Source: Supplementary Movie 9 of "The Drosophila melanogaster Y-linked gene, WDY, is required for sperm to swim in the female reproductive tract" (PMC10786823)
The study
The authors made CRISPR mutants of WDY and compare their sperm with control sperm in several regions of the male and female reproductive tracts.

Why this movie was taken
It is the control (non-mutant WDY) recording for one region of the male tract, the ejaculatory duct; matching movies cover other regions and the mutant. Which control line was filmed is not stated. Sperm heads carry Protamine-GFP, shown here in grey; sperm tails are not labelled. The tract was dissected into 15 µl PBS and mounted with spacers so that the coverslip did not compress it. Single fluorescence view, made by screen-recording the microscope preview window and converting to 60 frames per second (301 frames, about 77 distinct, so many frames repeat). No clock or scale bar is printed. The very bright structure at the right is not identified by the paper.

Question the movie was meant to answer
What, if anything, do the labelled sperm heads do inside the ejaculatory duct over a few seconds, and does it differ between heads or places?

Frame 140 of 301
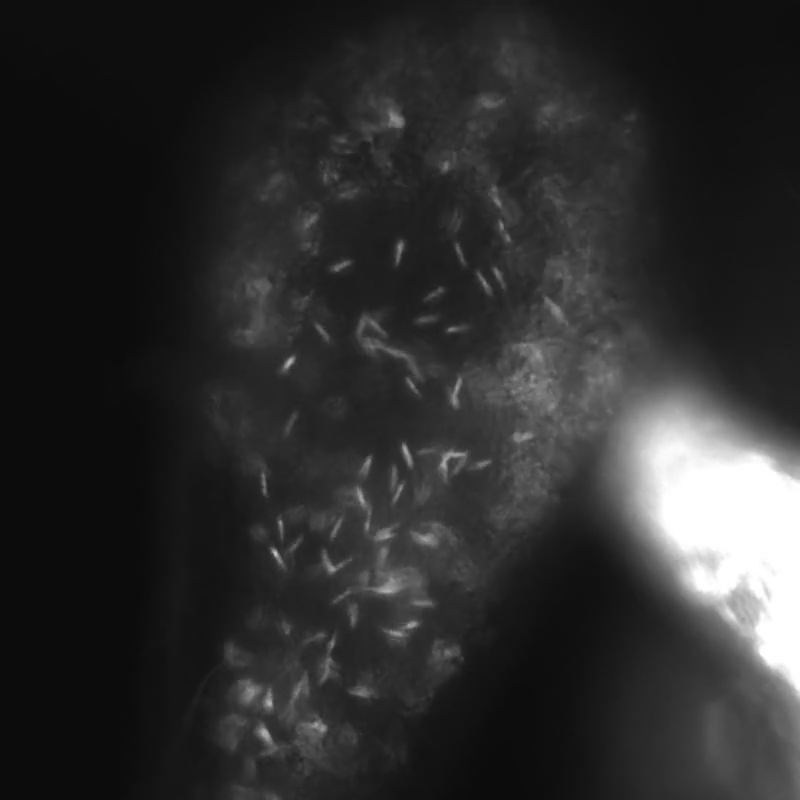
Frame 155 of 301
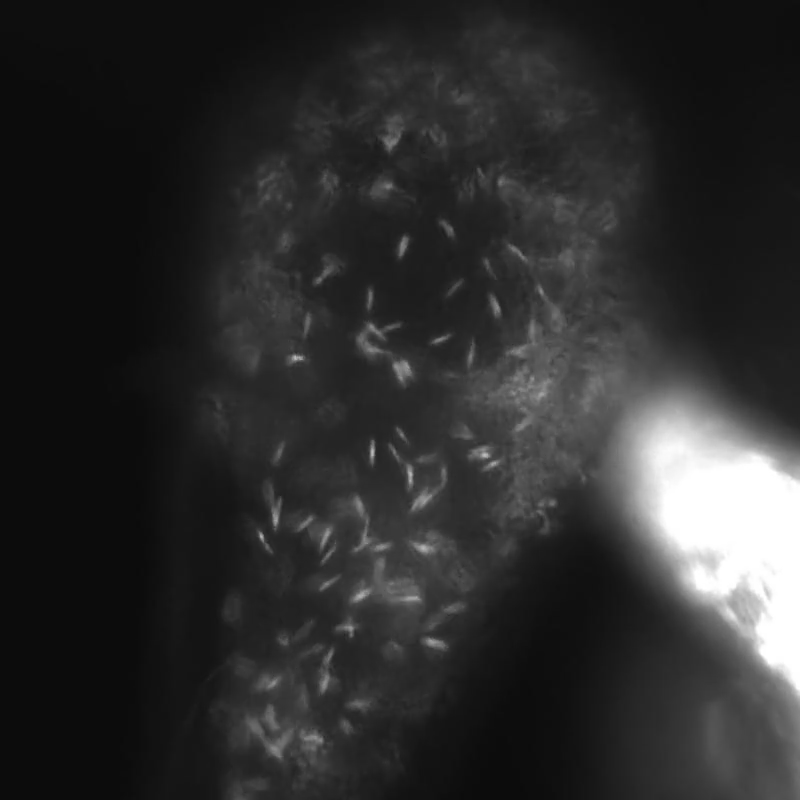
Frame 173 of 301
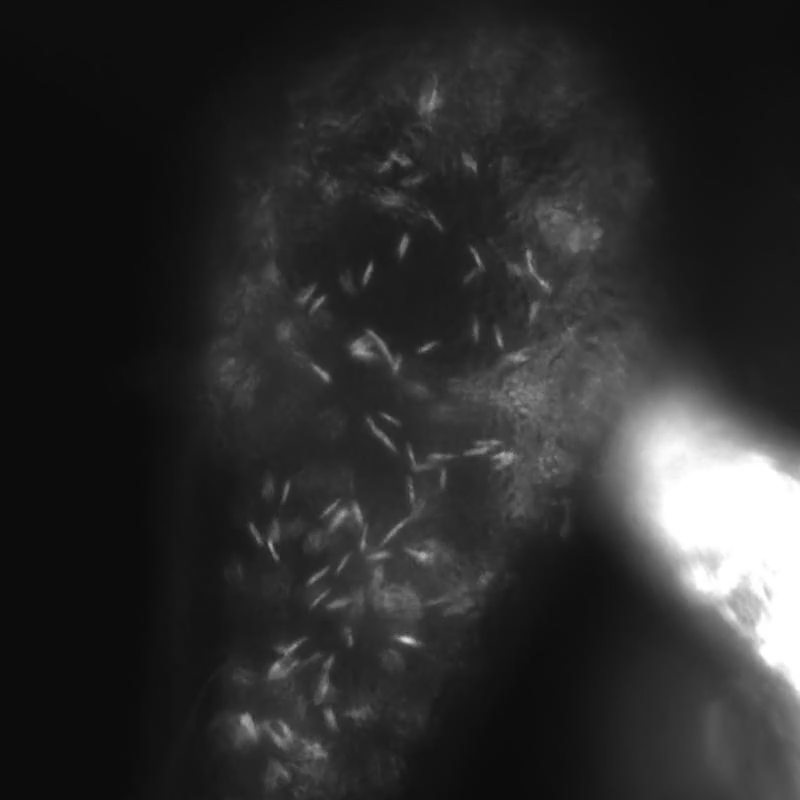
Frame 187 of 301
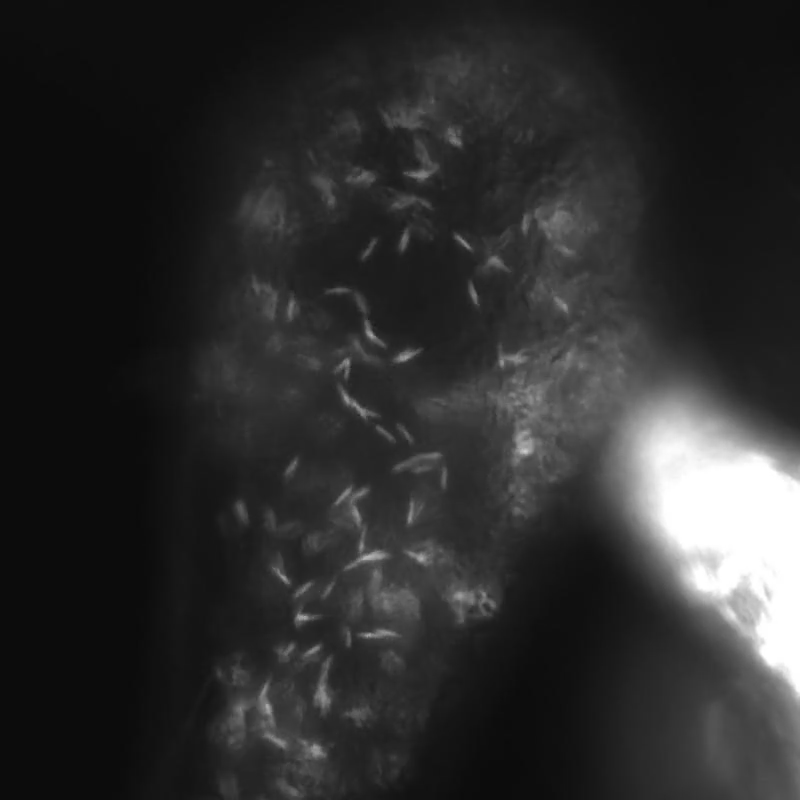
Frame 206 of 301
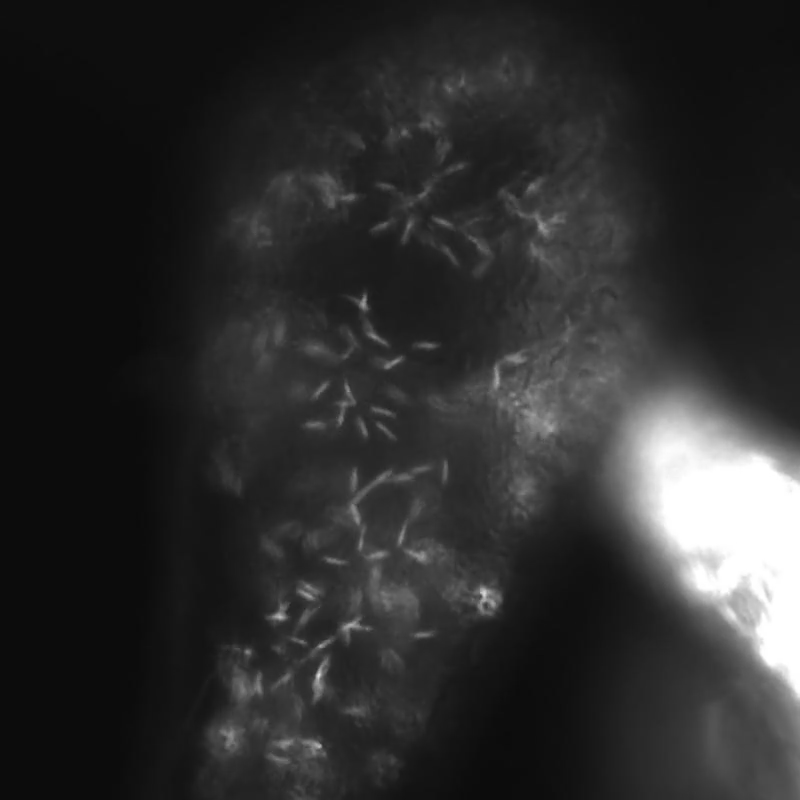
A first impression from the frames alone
Heads lie tangentially around a round head-free core, like a coil or whorl of sperm. Seen: by frames 163-187 the dark centre is nearly round. Crisp heads on its edge lie along the edge: upright on the sides, sloping opposite ways at upper left and upper right, near-sideways below. From about frame 103 the blurred signal also forms a ring, so the core seems poor in out-of-focus heads too. Known: the tails are nearly 2 mm long and unlabelled, so a head-free area need not be sperm-free. Inference: the core may be a coil of tails, with heads riding its outer turns. The notes treated an earlier circuit (frame 31) as passing order. Here a tangential ring returns later, more complete, so whorls may form repeatedly without external flow.

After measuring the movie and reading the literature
Fly sperm heads skirt a dark core
In one film of one fly's sperm duct, sperm heads near a dark patch with few heads lie somewhat more along its edge than chance predicts and pass it in both directions (18 clockwise, 22 anticlockwise of 48 tracks), but whether tails are coiled inside it cannot be seen.

Two things must be said first. Tails are unlabelled and there is only one control-duct film, so the proposed tail coil cannot be tested here. And several measurements go against a clean ring.

In a control male's ejaculatory duct, Protamine-GFP sperm heads glide through the lumen around a dark area with few heads. The dark area is real: its centre is darker than its surround in 14 of 14 sampled images, from frame 1, so it did not form at frame 103. It stays near one place in frames 144-230, then drifts left.

The tangential arrangement is partly real. In seven distinct images (frames 160-190) heads score 0.33 (1 is tangential, 0 random), from 23 tracks, p=0.02. Over the film the 45-90 px ring scores 0.25 from 145 tracks, p=0.0003. But frames 1-102 score 0.01, and later blocks 0.24-0.41: one long, modest episode rather than a special moment or proven recurring whorls. The innermost heads show no order, and one is radial and nearly still. Moving the centre by 30 px can remove the effect, 4.8% of other centres do as well, and the largest gap between heads gives -0.30. Other dark spots in the film score 0.09 and in the control uterus -0.02.

Heads move along their own axis: 3.8 px per step against 0.65 across, in 354 tracks. Of 48 rim tracks, 18 go clockwise and 22 anticlockwise. Mean circulation is near zero, and an imposed rotation was recovered. This speaks against a steady vortex. It does not exclude a weak rotation that changes sense: circulation keeps one sign for many steps (15-62, 85-136, 264-296), and the few rim tracks in two blocks are one-way. I did not test those runs.

Why paths curve, and what fills the core, is untested. Tails from a torn control seminal vesicle lie in loops and arcs, which makes a coil plausible; fluid or secretion skirted by swimming sperm would look the same. I give curved traffic past a head-poor region 55%, chance and selection 20%, a tail coil 12%.

The paper reports swift control heads and plots short tracks in Fig. 3g, without a ring or core. The nearest opened work, PMC5908526, models swirling sperm suspensions. New is only a weak edge alignment in one film. Several control ducts imaged with a tail label would decide it.

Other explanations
1. Chance plus choice of place and moment (about 20%). For: 4.8% of centres do as well, no inner order, failed largest-gap test. Against: order persists over four blocks with a centre chosen without head angles, though slow heads are shared between blocks.
2. Coil of tails with heads on its turns (about 12%). For: tails from a torn control seminal vesicle form loops and arcs; a coil can hold heads of both polarities. Against: a radial, almost still inner head; no order early; tails unseen.
3. Secretion, fluid or a fold that excludes heads and whose edge guides them (about 8% as sole cause; also compatible with the best explanation). For: dark from frame 1, slow drift. Against: nothing identifies it.
4. Weak rotation with changing sense (about 5%). For: circulation runs of one sign and one-way tracks in two small blocks. Against: long-term mean near zero, traffic both ways; few bright heads in the annulus could cause the runs. A steady one-way vortex over the whole film is not supported.
5. Recording artefact: repeats removed; the large step near 178 affects speed more than angle.

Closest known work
Nearest opened: PMC10786823 (source): same movie, swift control heads; what is left is the weak edge alignment around a dark core, in one film. PMC5908526 (opened by keyword): simulated sperm suspensions that aggregate or swirl, citing ram-sperm swirling and vortex arrays near surfaces; shares large-scale sperm order, differs in cell length, geometry and a turbulence-like state. PMC3098850 (opened by keyword): Drosophila sperm swimming direction and heads massed in the seminal receptacle; other organ, no whorl in the passages returned. PMC10847118 (opened by keyword): heads share an orientation in the distal seminal receptacle; static, not around a core. PMC9915733 (preprint of the source): not opened. Eight searches found no head-free core or whorl in a Drosophila ejaculatory duct; papers outside the openly licensed set were not searchable.

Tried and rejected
Largest head-free disc as core: unstable, window T=-0.30. Ring starting at frame 103: dark core from frame 1. Order special to 163-187: equal in 191-245. Repeated whorls: frame 31 alone scores 0.57 (p=0.007) but is one of 77 images, and its block averages 0.01. Steady vortex: mean circulation near zero, two-way tracks, with a synthetic control recovered, though runs of one sign remain unexplained. Same order at other dark spots (0.09) or in uterus (-0.02): not seen. Some detections in the bright flank patch are false.

